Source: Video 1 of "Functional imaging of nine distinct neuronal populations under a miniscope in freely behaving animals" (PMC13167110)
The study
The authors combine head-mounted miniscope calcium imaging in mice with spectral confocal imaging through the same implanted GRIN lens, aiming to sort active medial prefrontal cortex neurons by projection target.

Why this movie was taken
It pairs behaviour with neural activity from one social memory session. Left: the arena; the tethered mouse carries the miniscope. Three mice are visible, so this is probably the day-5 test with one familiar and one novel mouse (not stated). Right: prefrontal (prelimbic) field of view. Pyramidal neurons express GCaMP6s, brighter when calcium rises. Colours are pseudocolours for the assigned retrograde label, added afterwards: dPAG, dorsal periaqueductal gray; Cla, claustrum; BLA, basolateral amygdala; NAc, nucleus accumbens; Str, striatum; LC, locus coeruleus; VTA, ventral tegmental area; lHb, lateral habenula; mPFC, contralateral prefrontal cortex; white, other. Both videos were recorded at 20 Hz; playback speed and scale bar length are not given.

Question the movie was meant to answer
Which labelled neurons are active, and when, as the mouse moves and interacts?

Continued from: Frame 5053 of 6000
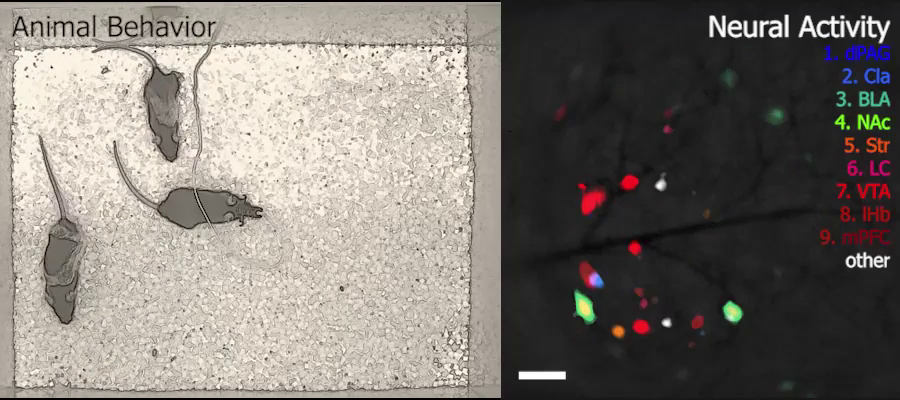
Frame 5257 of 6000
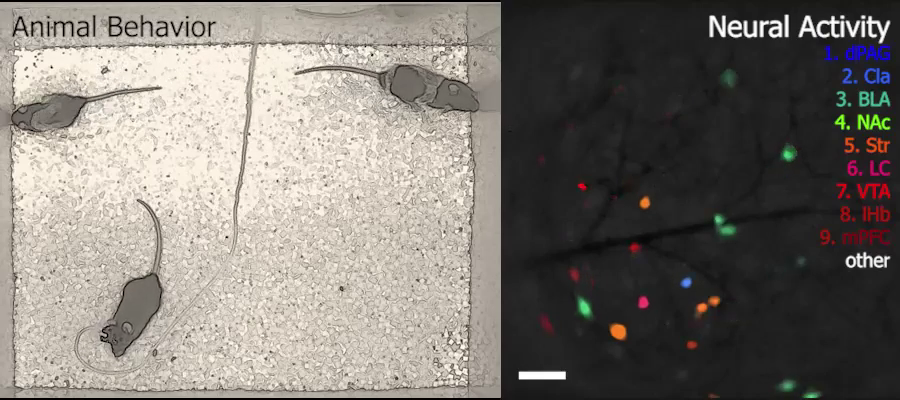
Prelimbic cortex broadens and then narrows across a run of contacts its owner receives. A partner's snout is first at the wearer's rump, with 13 of about 80 somata lit, the narrowest state here. About 1 s later, if playback is real time, the same partner is still at its rump but the wearer is now running in the open, and 32 cells light: VTA-, BLA-, Str-, LC-, Cla- and dPAG-assigned. Since similar touch accompanies both states, movement or the arousal that goes with it may set recruitment. The mix thins to 16 as a partner follows to the wall and the wearer slows, recovers a little, and is again 16 once the wearer is alone, with Str-, LC-, Cla- and BLA-assigned cells left.

The dPAG-assigned cells are not conspicuous at the later contacts, so they do not simply report being sniffed.

My proposed shared-input subset comes apart: the VTA-assigned cell at the vessel is bright while the upper neighbour dims during the following, and it is the last of them lit at the end, when the upper neighbour and the right BLA-assigned cell are both dark. The lower-left Str-assigned cell fades mid-encounter and relights in solitude, so separate inputs or local inhibition probably shape each cell's activity.

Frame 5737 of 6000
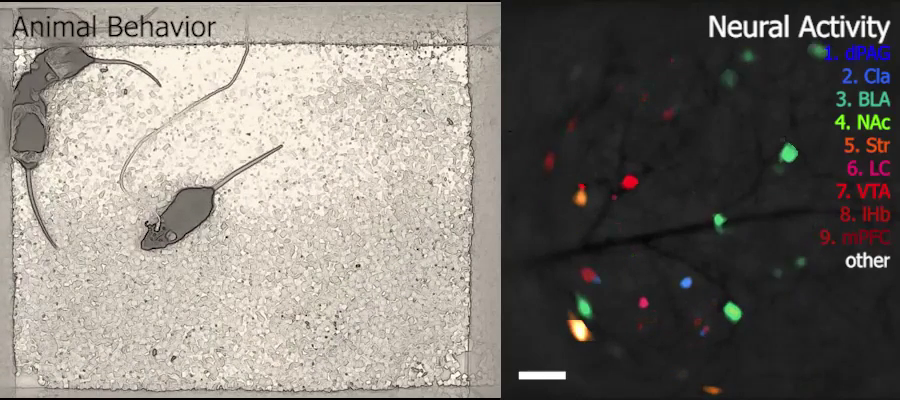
Prelimbic cortex swings from narrow to broad and back more than once as its owner crosses the arena. The mix widens once the wearer is in the open with both partners distant and peaks at 28 of about 80 somata while it is still alone, when VTA-, LC-, Str-, BLA- and dPAG-assigned cells are lit. It dips to 13 and rises again to 27 as the wearer comes close to one partner at the wall. It falls to seven with the wearer apart at the opposite wall, broadens as it leaves a corner crowd with a partner at its rear, then shrinks to nine under similar contact once the wearer has stopped at that wall. This again favours arousal, movement or turning over touch as the shared drive.

A dPAG-assigned cell below the vessel lights both in solitude and close to a partner, so it is not contact-specific. The right-hand BLA-assigned cell below the vessel switches on in the open and recurs for about 20 s if playback is real time, but goes dark at the narrow wall state and briefly in the corner, so it follows the ensemble. The BLA-assigned cell beside the vessel instead stays lit without a gap across nearly all of this, suggesting repeated firing.

Cla- and LC-assigned cells are conspicuous before and after this run, with the wearer alone, and less consistently between. They may share an input tied to solitude or place, though both have lit during contact before.

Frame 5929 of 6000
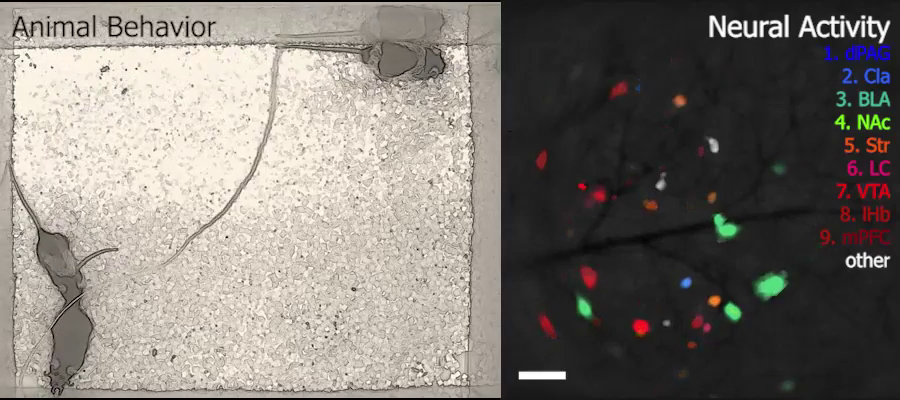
Prelimbic cortex contracts at one contact, then broadens as its owner leaves and again as it turns away. Eight of about 80 somata are lit with the wearer's head at the wall beside a partner. VTA-, LC-, Str- and BLA-assigned cells brighten, to 21, as it runs out with both partners behind, but the set collapses to seven when it halts in the open with the partners close behind its tail. The mix peaks at 27 half a second later, if playback is real time, as it turns apart from them, when several LC-assigned cells above the vessel and a dPAG-assigned cell below it are lit. Broad, narrow and broad again within about 1.5 s of leaving fits locomotion and turning better than touch.

Alone in the far corner, a BLA-assigned cell beside the vessel joins its already lit neighbour. The large right-hand BLA-assigned cell starts to brighten there, and flares once a partner noses the wearer's hindquarters. It was dark in the first corner, so corners alone do not recruit it.

My solitude idea for the Cla- and LC-assigned cells now fails for Cla: that cell is lit at both contacts, whereas the LC-assigned one is dark at the first. Their inputs probably differ. The upper and left VTA-assigned cells above the vessel are inconspicuous at the peak, so neither reliably marks broad recruitment.

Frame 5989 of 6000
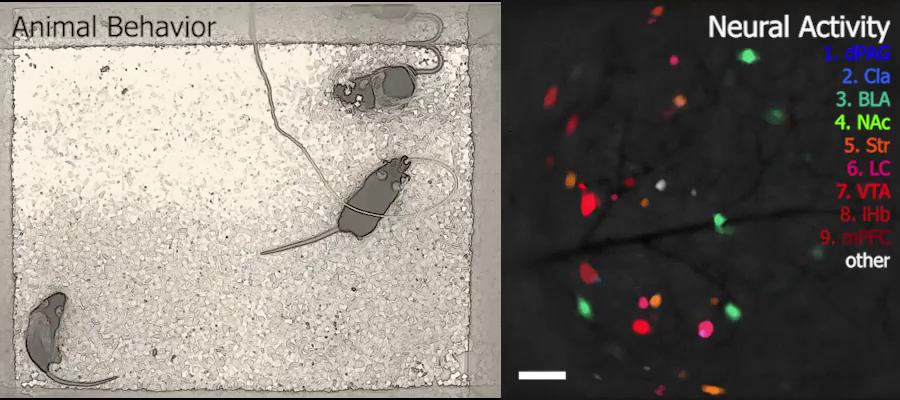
Prelimbic cortex narrows during close contact and rebuilds as its owner walks away, again pointing to movement, turning or arousal rather than touch as the shared drive. While a partner crowds the wearer in the corner, BLA-assigned cells below the vessel fade, but LC-assigned cells above and below the vessel brighten and a Cla-assigned neighbour stays lit, so the drop, to 14 of about 80 somata, is selective.

Once the wearer enters the open, the left VTA-assigned cell above the vessel, an adjacent Str-assigned cell and several BLA-assigned cells light up, and 22 cells are lit as it nears the other partner, without touching. Two upper BLA-assigned cells peak one after the other, while the Cla-assigned cell dims.

The large right-hand BLA-assigned cell flares again in the open, so its earlier flare was not specific to corners or contact. It then goes dark within ten frames. That is abrupt for GCaMP6s, so processing may suppress decay tails or playback may be accelerated. The wearer's fastest runs, about two body lengths per ten frames, would be ordinary running in real time, which favours processing; my real-time durations stay provisional.

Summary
Prelimbic pyramidal neurons combine social, spatial and internal-state inputs and relay the result to different targets. Firing admits calcium, which brightens GCaMP6s. Over 6000 frames (about 300 s if playback is real time, which the mice's running speed makes plausible), the network swung between narrow and broad ensembles, from 5 to 42 lit somata of 80 measured. Broad recruitment came during pursuit (41 cells, frame 1341, 67 s) and a dash across the arena (42, frame 3791, 190 s). Narrow states came when the wearer was nosed while sitting (5, frame 2521, 126 s), crowded in a corner (5, frame 3591, 180 s) or motionless and alone (5, frame 3981, 199 s). Late in the session the set fell to 7 at a halt and rose to 27 ten frames later on turning away (frames 5851–5861, 293 s).

Broad states mixed VTA-, Str-, LC-, BLA- and Cla-assigned cells, while individual cells followed their own courses. Recruitment rose with the wearer's speed, which fits a shared locomotor or arousal drive layered on cell-specific inputs. The movie does not show the drive itself.

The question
Partly answered. VTA-, BLA-, Str- and LC-assigned cells recur most, Cla-assigned cells are fewer, and NAc- and dPAG-assigned cells stand out occasionally. VTA, lHb and mPFC shades are hard to separate. When cells are active depends more on movement than on touch: about 14 cells are lit in the slowest third of moments and 22 in the fastest, and contact changes neither figure much (14 with and 14 without when slow; 21 and 23 when fast). No class has a contact signature in this view. Partner identity is unresolved, contact was judged only from touching outlines, and the lit-cell counts are no substitute for the original traces aligned to scored behaviour.

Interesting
1. The number of lit cells tracks the wearer's speed (rank correlation 0.59 over 344 well-tracked steps, 0.48 over all), without a lag at this sampling. A smaller set does the opposite: the BLA-assigned cell at the field's lower edge is lit in 87% of the slowest fifth of moments and 40% of the fastest, and one Str-assigned cell in 69% and 19%. In mouse anterior cingulate cortex, some neurons fire with running and others during inactivity (PMC8116624). Confidence is high for the association here, low for the cause, since arousal and turning go with speed and there are exceptions (frames 4101–4141). Test it by regressing traces on speed, turning, pupil size and contact, then manipulating noradrenergic input.

2. Sharing a label does not make cells fire together. Three VTA-assigned cells lie above the vessel, and my notes at first treated them as two. The upper and lower ones are lit together in 9% of moments, against about 12% expected by chance, so they are nearly independent rather than alternating. Over all measured cells, pairs within a class correlate no better than pairs across classes (0.03 and 0.04). Confidence is moderate, limited by signal overlap and label errors. Test it with demixed traces and paired recordings.

3. Active BLA-assigned cells dominate the right side, while VTA-, Str- and LC-assigned cells concentrate on the left and mix there (frames 1, 2293, 3493). Projection classes may follow depth: in mouse prefrontal cortex, NAc-projecting cells lie mostly in layers 2/3 and 5a and VTA-projecting cells in 5b and 6 (PMC9444245), and amygdala-projecting cells include layer 2 (PMC4804386). The right side may therefore be more superficial, which is a guess. Confidence is moderate for the pattern in this field, low for its cause, because uneven tracer uptake or spectral assignment could produce it. Test it by mapping all labelled cells in cleared tissue across animals, with tracer colours swapped.

